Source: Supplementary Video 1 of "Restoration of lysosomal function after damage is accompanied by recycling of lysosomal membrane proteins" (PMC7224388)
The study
The authors expose cultured human skin fibroblasts (AG-1518) to LLOMe (L-leucyl-L-leucine methyl ester), a compound that enters lysosomes and is converted there into a membrane-damaging polymer. They study how cells respond to the damage and what happens to lysosomal membrane proteins.

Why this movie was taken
To follow lysosomes live during exposure to 1 mM LLOMe. Cells were stained with Lysotracker Red (100 nM, 30 min; shown in purple/magenta), a dye that accumulates in acidic lysosomes, and Hoechst 33342 (2 µg/ml, 5 min; shown in green), which labels nuclei. Single panel, two colours merged, laser scanning confocal, 40x objective (NA 1.3). Images were taken every 10 s for 5 min; the file repeats frames (about 35 distinct images). No clock or scale bar is visible in the first and last frames, and the moment of LLOMe addition relative to the first frame is not stated.

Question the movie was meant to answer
Does the Lysotracker signal change in fibroblasts exposed to LLOMe, and if so, how and when?

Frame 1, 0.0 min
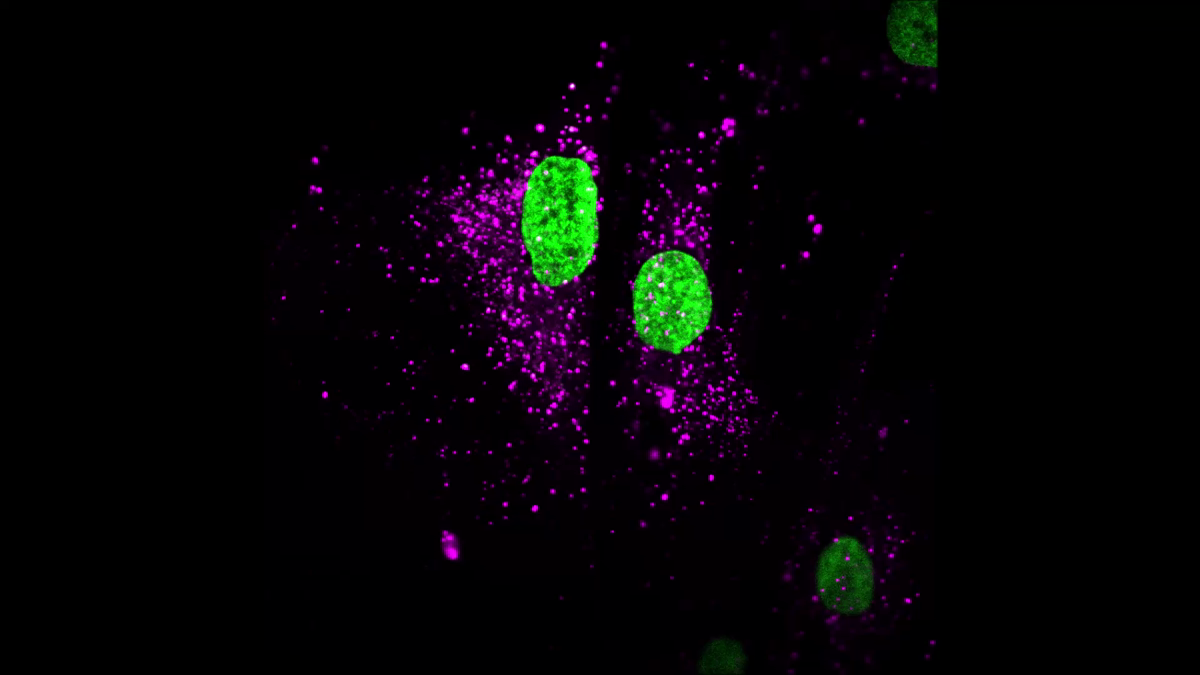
These skin fibroblasts still hold their lysosomes acidic: in the two central cells, Lysotracker is concentrated in hundreds of separate puncta, with little diffuse signal between them. Lysosomes stay acidic because the V-ATPase pumps protons in faster than they leak out through an intact membrane. Lysotracker, a weak base, crosses that membrane uncharged and is trapped once protonated, so each punctum reports both a working pump and a sealed membrane.

The lysosomes crowd around the Hoechst-labelled nuclei and thin out toward the cell periphery, as expected from the balance of inward and outward transport along microtubules. Puncta overlying the nuclei are probably lysosomes just above or below them, and a few larger bodies may be clusters or enlarged lysosomes. Neighbouring cells show fewer, fainter puncta, but their nuclei are dim too, so they may lie partly out of focus.

LLOMe tests this barrier. From other work, cathepsin C inside lysosomes converts it into membrane-damaging (LeuLeu)n-OMe polymers. If protons then escape faster than they are pumped, puncta should fade, although fading alone would not distinguish a small proton leak from rupture large enough to release enzymes. Because the time of LLOMe addition is unknown, this is an early acidic state, not necessarily an untreated baseline.

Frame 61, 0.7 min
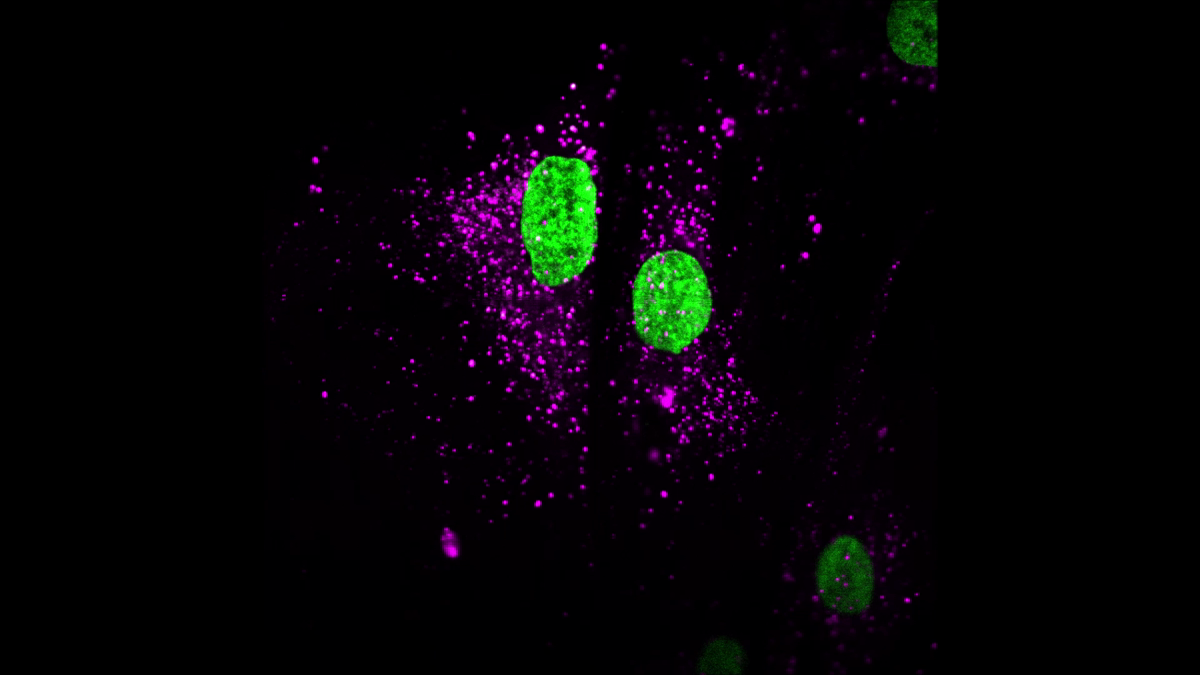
The lysosomes are still holding their acid. Over these 40 s, both central fibroblasts keep dense fields of sharp Lysotracker puncta around their nuclei, so proton pumping still keeps up with any leak in most lysosomes. A few small puncta at the periphery and in the dim neighbouring cell look weaker or are gone, but lysosomes drifting through the thin confocal plane could explain this as well as early proton loss.

Many lysosomes shift slightly while the larger bodies stay nearly in place. This mix fits short microtubule-based runs and jiggling in crowded cytoplasm, and does not itself indicate damage. If LLOMe is already present, the delay probably reflects the time it needs to enter lysosomes and be converted by cathepsin C into enough polymer to breach the membrane. If it has only just arrived or has not yet been added, no lag can be inferred.

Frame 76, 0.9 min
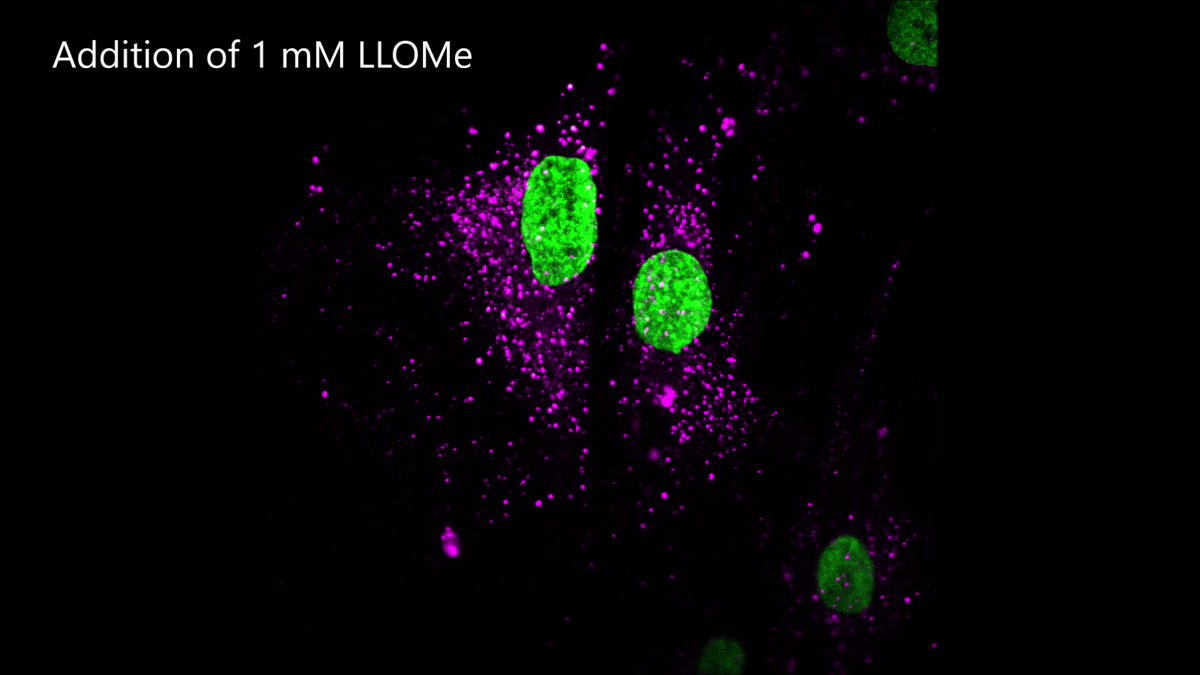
These fibroblasts are only now meeting LLOMe: the caption marking its addition appears at about 0.8 min, and their lysosomes have not yet visibly responded. Both central cells keep their crowded perinuclear Lysotracker puncta, and individual peripheral lysosomes stay about as bright as before, with only small shifts in position. Proton pumping therefore still outpaces any leak in most lysosomes.

This corrects the earlier uncertainty: the frames before the caption now read as an untreated baseline, so the few weakened puncta at 0.7 min probably reflect lysosomes moving through the focal plane or ordinary dye variation, and no LLOMe lag was being observed then.

The lag can be timed from here. The compound must mix through the medium, cross into the cells and lysosomes, and be polymerised by cathepsin C, so intact acidity within the first seconds is expected and does not show resistance to damage.

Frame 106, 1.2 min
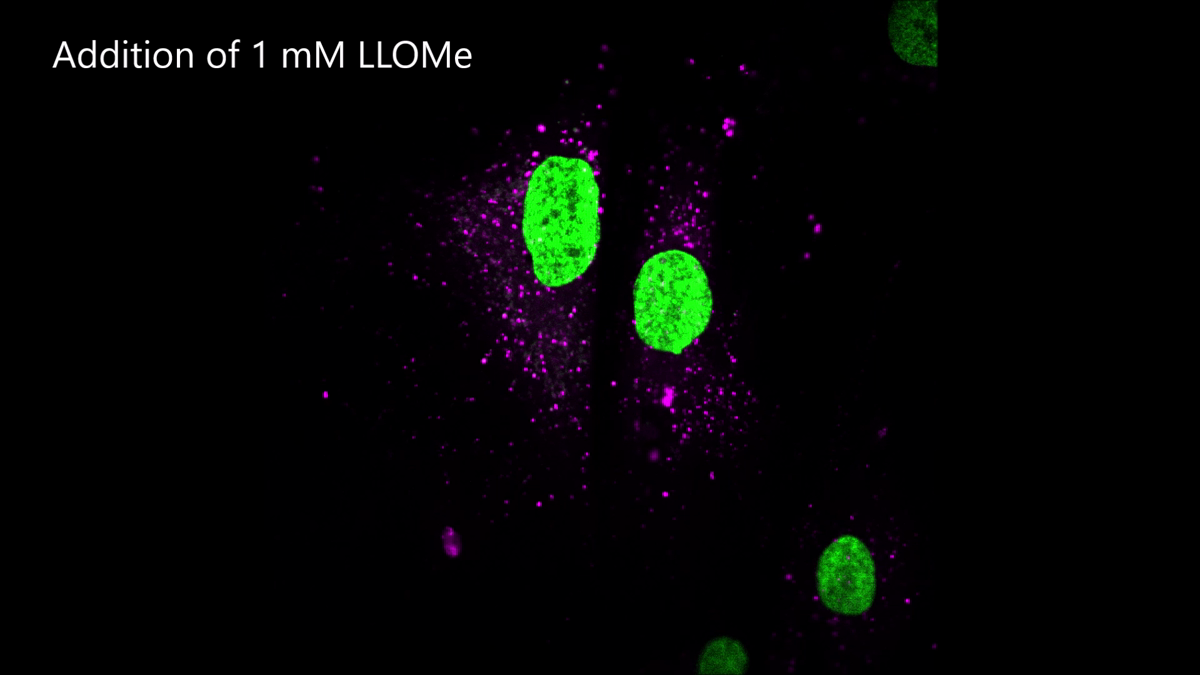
The lysosomes are now losing their acidity, with dye loss already visible about 12 s after the LLOMe caption. Lysotracker puncta in both central fibroblasts lose more than half their brightness by 1.2 min, almost in step (to about 42% and 46%). Loss is fastest in the left cell's far periphery and in the upper-right neighbour, where puncta nearly vanish. At 1.0 min the haze between puncta rises by about 30% in the left cell and 20% in the right, as expected if dye is escaping into the cytosol; then both haze and puncta dim. Earlier frames lost only about 6% in 50 s, so bleaching cannot explain the drop. A small focus shift may contribute, but surviving puncta stay sharp and in place.

The brightest puncta and larger bodies persist longer, perhaps because they hold more dye or differ in cathepsin C activity or buffering. Proton leak through polymer-damaged membranes is the likely cause. LLOMe, itself a weak base, could also raise lumenal pH first, and cathepsin C makes the polymer at near-neutral pH in vitro (PMC12871838).

Hoechst brightens in four of five nuclei, nearly twofold in the dim lower-right one, and a fine Hoechst-channel speckle doubles in the left cell's cytoplasm. Hoechst is also a weak base, so a lysosomal pool may be moving to DNA, but the upper-right nucleus dims, so focus or optical changes remain possible.

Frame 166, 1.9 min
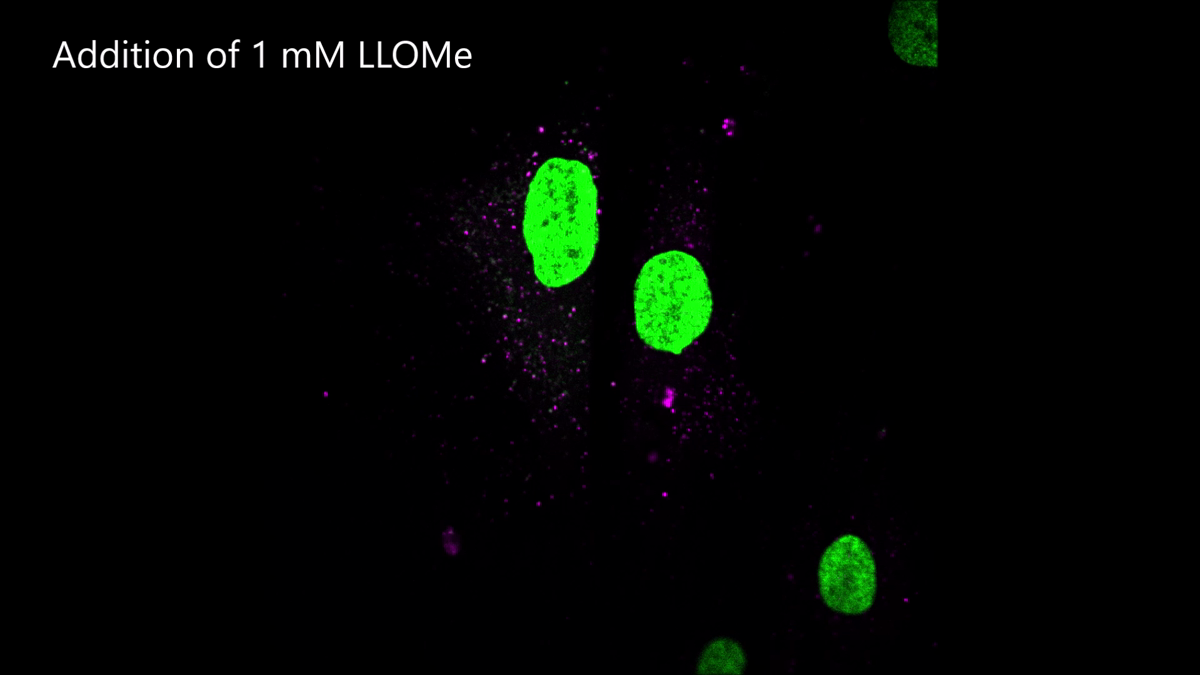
The loss of lysosomal acidity has spread to most lysosomes in both central fibroblasts, about a minute after the LLOMe caption. Lysotracker puncta dim where they sit rather than dispersing, including those overlying the nuclei, so lysosomes are losing trapped dye, not moving away. Punctum brightness falls to about a quarter of its starting level by 1.6 min and a fifth by 1.9 min, so the loss is already slowing. The two cells run in step, suggesting that LLOMe reached and overwhelmed their lysosomes at much the same rate.

The cytosolic haze falls well below its level before LLOMe, suggesting that freed dye is diluting out of the cell because few acidic compartments remain to recapture it. The larger perinuclear body and some puncta persist, though weaker, either still partly acidic or slower to release their dye. The lost gradient fits a proton leak exceeding V-ATPase capacity, but does not show enzyme release.

Hoechst rises a little further in the dimmer neighbouring nuclei, then slows; the central nuclei are near saturation and cannot show it. The Hoechst-channel speckle in the left cell's cytoplasm also climbs, to about three times its earlier level by 1.7 min, largely where lysosomes have dimmed. It could be redistributed Hoechst, mitochondrial DNA or autofluorescence that strong Lysotracker signal had hidden, so dye transfer to nuclei remains unproven.

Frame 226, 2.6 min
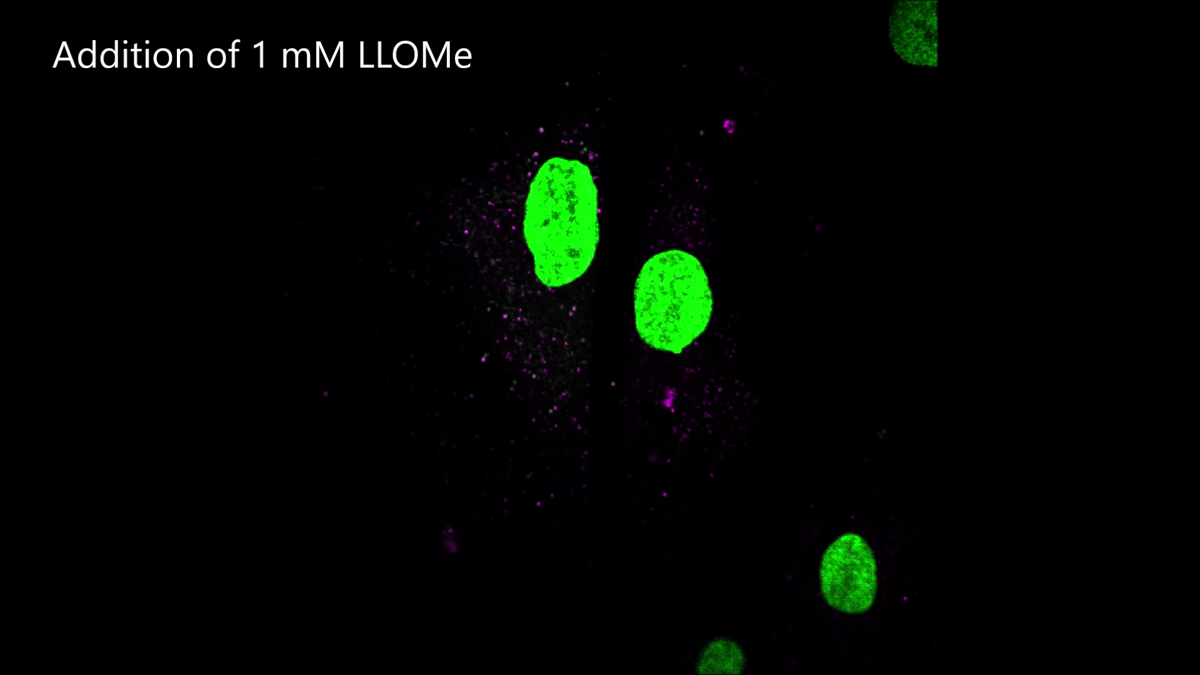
The lysosomes have entered a slow tail of dye loss, with no sign of regaining acidity. Over these 40 s, the remaining Lysotracker puncta in both central fibroblasts weaken gradually in place, and the larger body below the right nucleus loses about a third of its signal. The fast phase probably emptied lysosomes whose proton gradient collapsed outright. The residue may mark partly acidic lysosomes or dye bound to their contents, and bleaching could contribute to so gentle a decline.

The lack of brightening does not rule out membrane repair. In other cells, ESCRT-III reaches damaged endolysosomes within minutes (reviewed in PMC9436306), but resealed lysosomes would need time to re-acidify and might find little free dye left to trap.

Several left-cell puncta carry a larger share of Hoechst-channel signal because their Lysotracker fades while that signal barely changes. This overlap places at least some of the specks in lysosomes, favouring retained Hoechst or lipofuscin autofluorescence over mitochondrial DNA there. The central nuclei are too saturated to report further Hoechst uptake, but the dimmer neighbouring nuclei brighten by only about a tenth, so any dye transfer has slowed.

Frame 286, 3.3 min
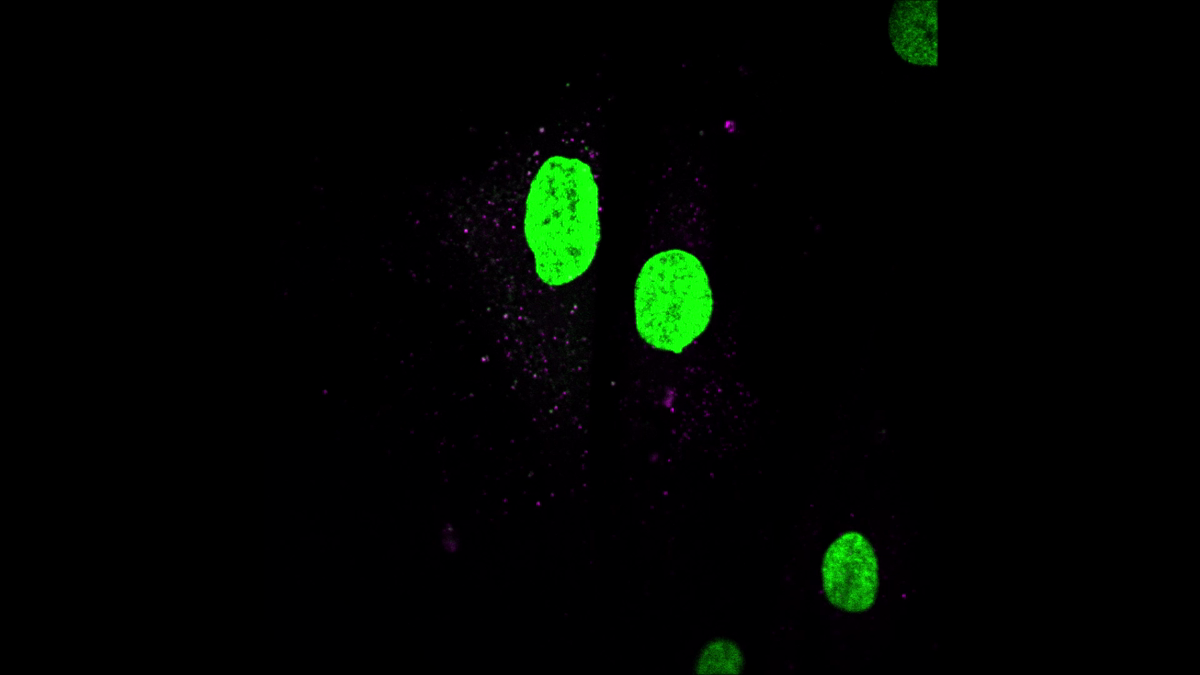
The lysosomes remain de-acidified and are still losing a little dye, about two and a half minutes after the LLOMe caption appeared. The surviving Lysotracker puncta in both central fibroblasts are nearly all the same ones as before, slightly weaker and close to their earlier positions. Almost none brightens, so there is no sign of restored proton trapping. The caption's disappearance near 2.9 min does not by itself indicate washout.

The larger bodies differ in pace: the one below the right nucleus loses about a quarter of its Lysotracker signal, while the compact one beyond the upper end of that cell holds its peak brightness. The latter may still be partly acidic, take up or process LLOMe less efficiently, or hold dye bound to its contents; Lysotracker cannot separate these. Both also gain a faint Hoechst-channel signal, which could be Hoechst uptake, or autofluorescence that intense Lysotracker had hidden.

The two central nuclei keep their outlines, including a small bump at the lower end of the right one, with no condensation or fragmentation; their Hoechst is too saturated to show a change. Lysosomal acidity has thus collapsed without visible nuclear signs of death, although minutes are too short to rule out later death.

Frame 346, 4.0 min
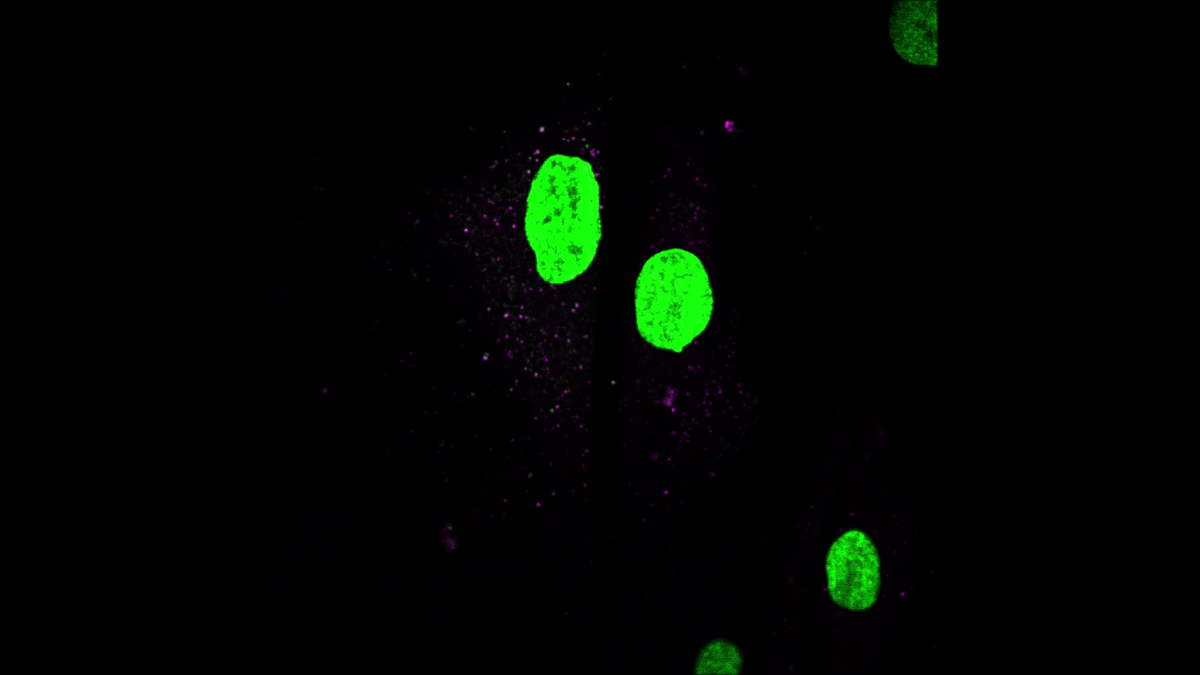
The lysosomes have settled into a nearly steady de-acidified state, a little over three minutes after the LLOMe caption appeared. Almost every Lysotracker punctum left in the two central fibroblasts persists close to its earlier position, losing only about 5–15% over these 40 s. The total signal of the body below the right nucleus is now flat, so its earlier decline has levelled off, while the compact one beyond the upper end of that cell stays brightest.

This plateau suggests that most of the readily released dye has gone. The remainder probably sits in partly acidic lysosomes or is bound to their contents, and the slow pace leaves little room for strong bleaching.

The very faint signal between puncta, by contrast, rises by about a quarter in both central cells and the lower-right neighbour. It is diffuse, so it does not mark re-acidified lysosomes; dye re-entering cytoplasmic membranes or a slow focus change could cause it.

Puncta as a group do not regain signal. In other cells, recovery has been followed for about nine minutes (Magic Red, PMC10860759) to 45–90 min (Lysotracker, PMC12865045) after brief LLOMe exposure and washout, so continued damage, unfinished repair and scarce free dye all remain possible. The central nuclei still show no condensation.

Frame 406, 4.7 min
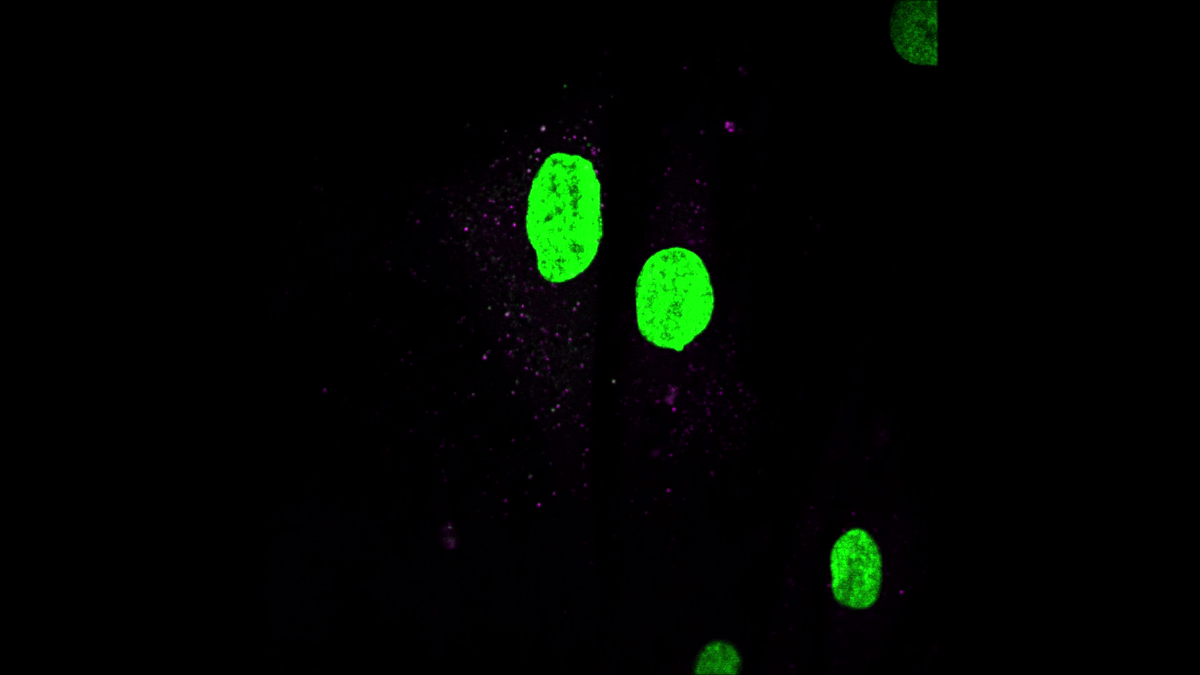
The lysosomes stay de-acidified almost four minutes after the LLOMe caption, and nothing suggests they are regaining their proton gradient. The remaining Lysotracker puncta in both central fibroblasts are largely the same ones, weakening slowly by some 15–20%. Even the compact body beyond the upper end of the right cell, the brightest survivor, is a little dimmer, so it shows no sign of renewed dye trapping. The faint diffuse signal keeps creeping up between puncta, so the small punctum losses could be residual leakage, bleaching or slight focus drift. The lower-right neighbour's nucleus also continues to shift and narrow as its Hoechst rises, which fits either focus drift or real contraction.

The response therefore has a short lag, a steep loss of about four-fifths of punctum signal in roughly a minute, and a long plateau. That course fits proton leak overwhelming the V-ATPase in most lysosomes, with any repair too slow or too incomplete to register here. Lost Lysotracker need not mean cytosolic pH: in other cells, LLOMe-damaged lysosomes settled near pH 6 (PMC11698090). Lysotracker also cannot show whether membranes have begun to reseal, or whether cathepsins escaped. The central nuclei remain uncondensed, so this collapse precedes any visible nuclear sign of death.

